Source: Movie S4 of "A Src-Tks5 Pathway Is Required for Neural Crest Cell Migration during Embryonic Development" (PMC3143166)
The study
The authors lower Tks5 in zebrafish embryos with morpholinos, or inhibit Src family kinases, and examine neural crest cells and the tissues they form. They also use a mouse neural crest stem cell line.

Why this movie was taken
It is one of a set comparing control morpholino, Tks5 morpholino alone, and Tks5 morpholino with mouse Tks5 RNA. Here a Tg(sox10:RFP) embryo received Tks5 morpholino plus RNA for Tks5FF, mouse Tks5 with its two Src phosphorylation sites (Y557, Y619) mutated. RFP marks neural crest cells, before and after they migrate; it is shown in grey. Single panel, Z-projected laser confocal images of a live embryo at 30 hours post fertilization, one frame per 10 min, 8 frames (stated as 1.3 h). Scale bar 30 µm. No clock or orientation labels are printed.

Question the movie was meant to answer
When endogenous Tks5 is reduced and Tks5FF is supplied, how do the neural crest cells move, in which direction, and what shapes and protrusions do they show?

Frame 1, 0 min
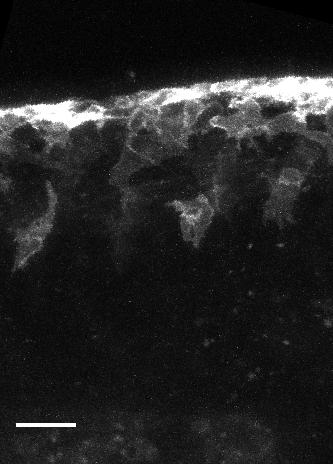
The neural crest of this 30 hpf embryo, marked by sox10:RFP, is partly dispersed: most labelled cells are still crowded along what is probably the dorsal midline, and only a few lie ventral to them. Trunk crest cells normally leave the dorsal neural tube, lose their tight packing, and crawl ventrally, first as chains between neural tube and somites and later beneath the epidermis (PMC4893160), giving rise to pigment cells, neurons and glia. Crawling needs actin-driven protrusion, adhesion turnover and often matrix remodelling. In other cells, Src phosphorylates the scaffold Tks5, which helps assemble podosomes and invadopodia, actin-rich structures that degrade matrix; phosphorylated Y557 recruits the adaptor Nck (PMC6991978). Here endogenous Tks5 is lowered and replaced with Tks5FF, which Src cannot phosphorylate at Y557 and Y619, so the test is whether those sites are needed for migration.

Beneath the crowded band, a broad cell extends a blunt process along the body axis. Farther ventrally, one cell is drawn out to nearly 50 µm, another is compact with short, pointed corners, and a dimmer one has small ventral projections. A still fainter, probably deeper column lies between the long and compact cells. Counting it, the four sit about 40 µm apart, which suggests segmental streams. They end roughly halfway between the dorsal margin and the yolk, and the flank below has almost no recognisable crest cells. This could mean impaired migration or simply the stage and trunk level; one frame cannot reveal direction or speed.

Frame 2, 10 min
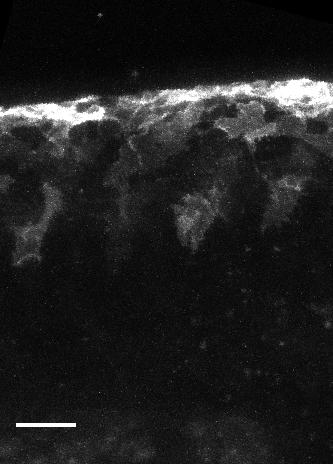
The crest cells are remodelling their protrusions without clearly moving ventrally, so Tks5FF-supplied cells still have an active cortex and cytoskeleton. The broad cell beneath the dorsal band has pulled in part of its blunt axial process and now tapers ventrally into a thin strand about 20 µm long, reaching toward the dimmer ventral cell. If newly grown, the strand extended at about 2 µm/min, plausible for an actin-driven filopodium. It could instead be a tether between the two cells, or a process previously out of focus.

The long cell has exchanged its pointed ventral tip for a two-cornered foot with a concave edge between the corners, probably anchored by adhesions at each. The compact cell has lost its sharp dorsal corner and become rounder, while the dimmer cell's several ventral projections have given way to a single taper. Their ventral ends moved only about 2–3 µm, similar to the embryo's drift. Ten minutes is too short to call migration blocked.

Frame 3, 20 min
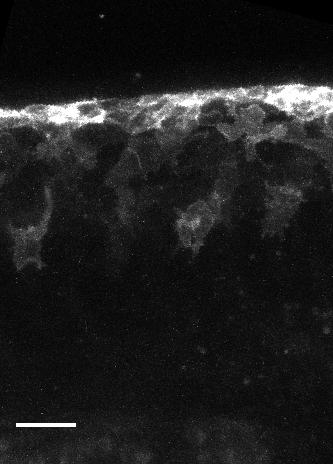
The crest cells keep reshaping their protrusions while their bodies gain almost no ground. The broad cell beneath the dorsal band has largely lost its long strand; at the same site it has a blunt ventral process, about 8–10 µm long and 5 µm wide, with only a faint, curved thread a few micrometres long beside its tip that no longer reaches the dimmer cell. This weakens the idea of a stable tether and suits a transient filopodium replaced by a broader protrusion, although a snapped tether or drift out of the imaged stack would look similar.

The long cell has thinned its dorsal end to roughly half its former width while keeping its two-cornered foot. That persistence fits anchored corners, and the thinning probably means cytoplasm is being drawn ventrally by contraction. The dimmer cell has swapped its single taper for a broader, two-cornered end, and the compact cell bears small ventral spikes. Their ventral ends shifted about 2–4 µm while the dorsal margin and flank drifted 2–3 µm the same way, so these Tks5FF-supplied cells can protrude but show no clear net migration yet.

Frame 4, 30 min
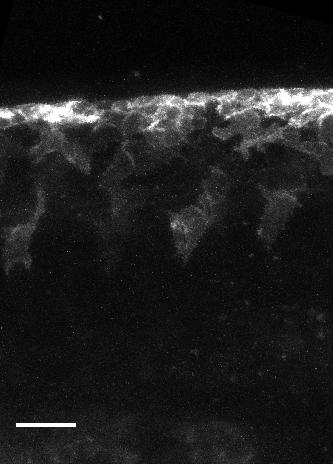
The crest cells are still redistributing their protrusions, and two ventral cells now show a modest ventral reach. The compact cell has gathered its small spikes into one tapered point about 4 µm farther ventral, and the dimmer cell has traded its two-cornered end for a narrow tip about 5 µm lower, while its dorsal corners remain drawn out. Embryo drift supplies about 2 µm of each gain. The remainder suggests leading protrusions consolidating while the rear stays attached; neither cell body has clearly followed.

The broad cell has partly withdrawn its ventral process, which is now short and forked, while its axial arm has become a straight bar reaching toward the dorsal band, so its protrusions are not committed to one direction. Beneath another part of the band, a crest cell now shows a wedge-shaped process aimed ventrally, either newly extended or newly in focus.

The long cell keeps its two-cornered foot. It has shifted about 6 µm along the axis, but its neighbours shifted 3–5 µm the same way, so most of this is probably embryo drift.

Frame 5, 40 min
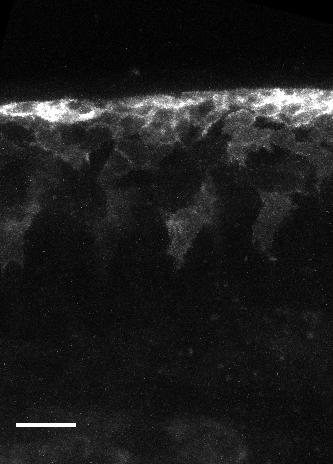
The crest cells are still switching protrusions quickly, but the ventral reach of the previous interval has nearly stalled. The dimmer ventral cell's narrow end holds within about 1 µm of its earlier level, its dorsal corners also level; a small fluorescent speck that already lay ventral to it now almost touches its tip and should not be read as an extension. The compact cell's tip sits about 2 µm lower, little more than drift. A rear that is still attached, or weak grip at the front, could explain why neither body follows.

The wedge-shaped process beneath the band has become broader and blunter, its tip pulling back a few micrometres, probably by actomyosin contraction where adhesions were not maintained. The broad cell's straight axial bar has faded, while its ventral process is now broader and a few micrometres longer, so retraction on one side goes with protrusion on another. Just beside it, a crest cell at the lower edge of the band shows a slender oblique process with a bright tip, either newly extended or newly in focus.

The long cell's thin dorsal end has faded, from either tail retraction or a focus shift; its foot has not advanced. Tks5FF-supplied cells therefore remain motile at their edges, without clear body translocation.

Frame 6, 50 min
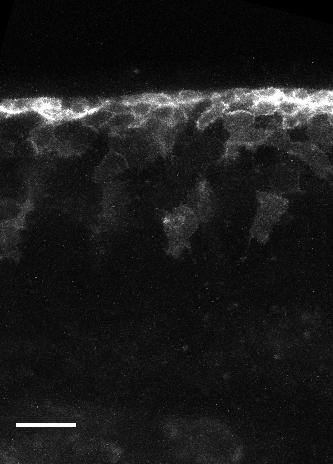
The two cells that had reached ventrally now pull their leading ends back, so that advance was not held. The dimmer cell's narrow end has become a blunt edge about 4 µm more dorsal, while its dorsal corners stay nearly level; a fine thread about 10 µm long now runs ventrally from one front corner, probably a retraction fibre left on an adhesion, although a new filopodium would look similar. The compact cell has lost its single point for a blunt, cornered end about 5 µm higher. The flank beside them hardly drifted, so the retraction is the cells' own and suggests actomyosin contraction outpacing adhesion at the front.

The compact cell appears as a rounded body beside a distinct dorsal piece, so it may be two overlapping cells, perhaps a leader and a follower in one chain. Beneath the band, protrusion changes site: the earlier wedge has flattened and withdrawn by several micrometres, whereas farther along the band a different edge, previously flat, now tapers to a point about 5 µm more ventral. The slender oblique process beside the broad cell has become a bright-rimmed finger with its tip pulled back a few micrometres, and the broad cell keeps its ventral process. Protrusion therefore continues, but without sustained ventral translocation.

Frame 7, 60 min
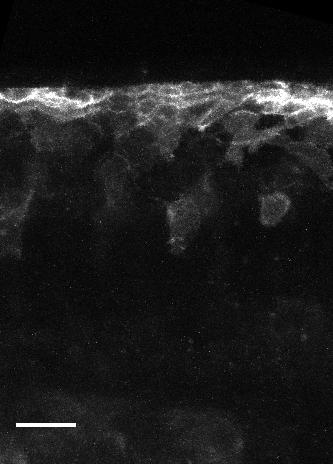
The dimmer ventral cell goes on withdrawing and rounds up. Its tapered front has gone, shortening it from about 26 to 17 µm, and its ventral end now lies roughly 9 µm more dorsal while its dorsal side stays nearly level. The smooth outline with a brighter rim fits loss of front adhesions and cortical actomyosin tension pulling the cell into a sphere. Its fine ventral thread is no longer visible, as expected if a retraction fibre detached. Rounding before mitosis is another possibility; trunk crest cells are known to stall before they divide (PMC4893160). Early cell death is possible too, though there is no blebbing or fragmentation yet.

The compact cell behaves differently: it remains spread, keeps a ventral end with small bright points only about 2 µm higher, and may have a thin new process along the body axis. Beneath the band, the bright-rimmed finger beside the broad cell has become a straight, oblique bar with its tip nearly level, and the broad cell again shows a bright axial bar together with its ventral process. The dorsal margin has shifted dorsally by about 4 µm while the flank hardly moved, so a slight roll or focus change probably contributes to the band's altered texture. Net ventral migration is still absent.

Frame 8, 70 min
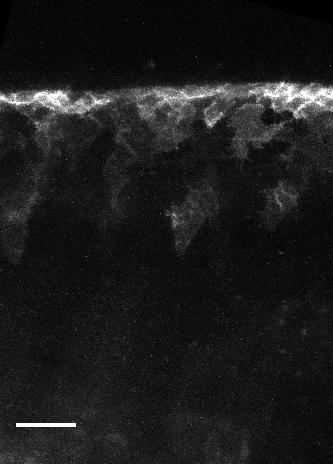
The rounded ventral cell has lost its spherical outline again, so its rounding at 60 min was not a lasting collapse. It is now irregular and about 25 µm long, mostly because its dorsal side reaches about 5 µm farther dorsally, with a brighter dorsal part crossed by a sharp, branched ridge and a dim ventral part that ends only about 1–2 µm lower. The ridge could be a membrane fold, a boundary between overlapping cells, or a new interface between daughters. Division therefore remains possible, but two separate daughters cannot be resolved. Early death now looks less likely, as no fragmentation is evident.

The compact cell has consolidated its cornered ventral end into a single wedge while keeping small lateral spikes, and its tip gained no more than about 1 µm. The long cell's foot, previously cut by the edge of the field, shows a taper about 2–3 µm lower. Beneath the band, the oblique bar has become a compact, bright-rimmed cell with its tip at nearly the same level, while the broad cell still keeps its ventral process.

Over 70 min, these Tks5FF-supplied cells repeatedly extend and retract without sustained ventral translocation. This fits poor conversion of protrusion into migration, but this movie alone cannot put the blame on the missing Src sites.

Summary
Trunk neural crest cells migrate by coupling actin protrusion to adhesion, contraction and rear release. In other cells, Src-phosphorylated Tks5 also supports podosomes that remodel matrix. Here endogenous Tks5 was lowered and Tks5FF supplied. At 0 min most sox10:RFP cells crowded along the probable dorsal midline, with four streams about 40 µm apart ventral to them, one of them faint and probably deep.

From 10 to 20 min the cells replaced thin processes with blunt or two-cornered ends. By 30 min two ventral cells, the compact and the dimmer one, extended narrow fronts and held them to 40 min, about 10 µm beyond their starting levels; the embryo drifted about 6 µm the same way, leaving some 3–5 µm of their own. At 50 min both fronts retracted, now with almost no drift, probably because contraction outpaced adhesion, and a fine thread trailed from the dimmer cell. That cell rounded at 60 min and was irregular again at 70 min. Beneath the band, protrusions came and went at several sites, while the broad cell kept a ventral process from 20 min on. Measured from the dorsal margin, the ventral ends of all three bright cells finished within about 4 µm of where they began, so vigorous reshaping produced no sustained ventral translocation.

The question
The movie answers partly. With Tks5FF, the crest cells made filopodium-like strands, blunt processes, two-cornered feet and tapered fronts, and changed them within 10 min. Protrusions pointed ventrally and along the axis. The clearest directed movement was a small ventral extension by 30–40 min, reversed at 50 min. Protrusion therefore persists while productive migration appears poor. The companion movies agree: in the control and in the embryo given wild-type Tks5, the leading crest cells lie about 110–140 µm below the dorsal margin, close to the yolk, with long, branched processes, whereas in this embryo and the morpholino-alone embryo most stop about 75–90 µm below it as short, compact cells. One morpholino-alone stream still advanced, so the block is not absolute. This fits failed rescue by Tks5FF, but with one embryo per condition, stage, trunk level, Tks5FF dose and developmental delay, reported in most Tks5 morpholino-injected fish in another study (PMC3433428), could also contribute. RFP does not show podosomes or matrix degradation.

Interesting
First, two cells about 40 µm apart extended by 30–40 min and retracted together at 50 min. They might share a guidance or mechanical cue, but drift supplied over half of the apparent extension; the joint retraction is better supported. Confidence in a shared cue is low. Faster imaging with labelled somites, followed by correlating tip positions after drift correction, would test it.

Second, at 0 min three ventral cells ended at similar depths, about 77–87 µm from the dorsal margin and roughly halfway to the yolk, and none passed far beyond. They may meet a tissue or matrix boundary that they cannot cross, or simply be at an earlier stage. Confidence in the shared level is moderate, in a barrier low. Laminin or fibronectin labelling, longer imaging and stage-matched controls would help.

Third, one cell rounded and then became irregular, with a sharp internal ridge, within about 20 min. This could be adhesion loss with re-spreading, or division; early death seems less likely. Trunk crest cells do stall before dividing (PMC4893160). Confidence in the shape change is fairly high, in its cause low. Histone, membrane and F-actin reporters plus a caspase sensor would distinguish these.

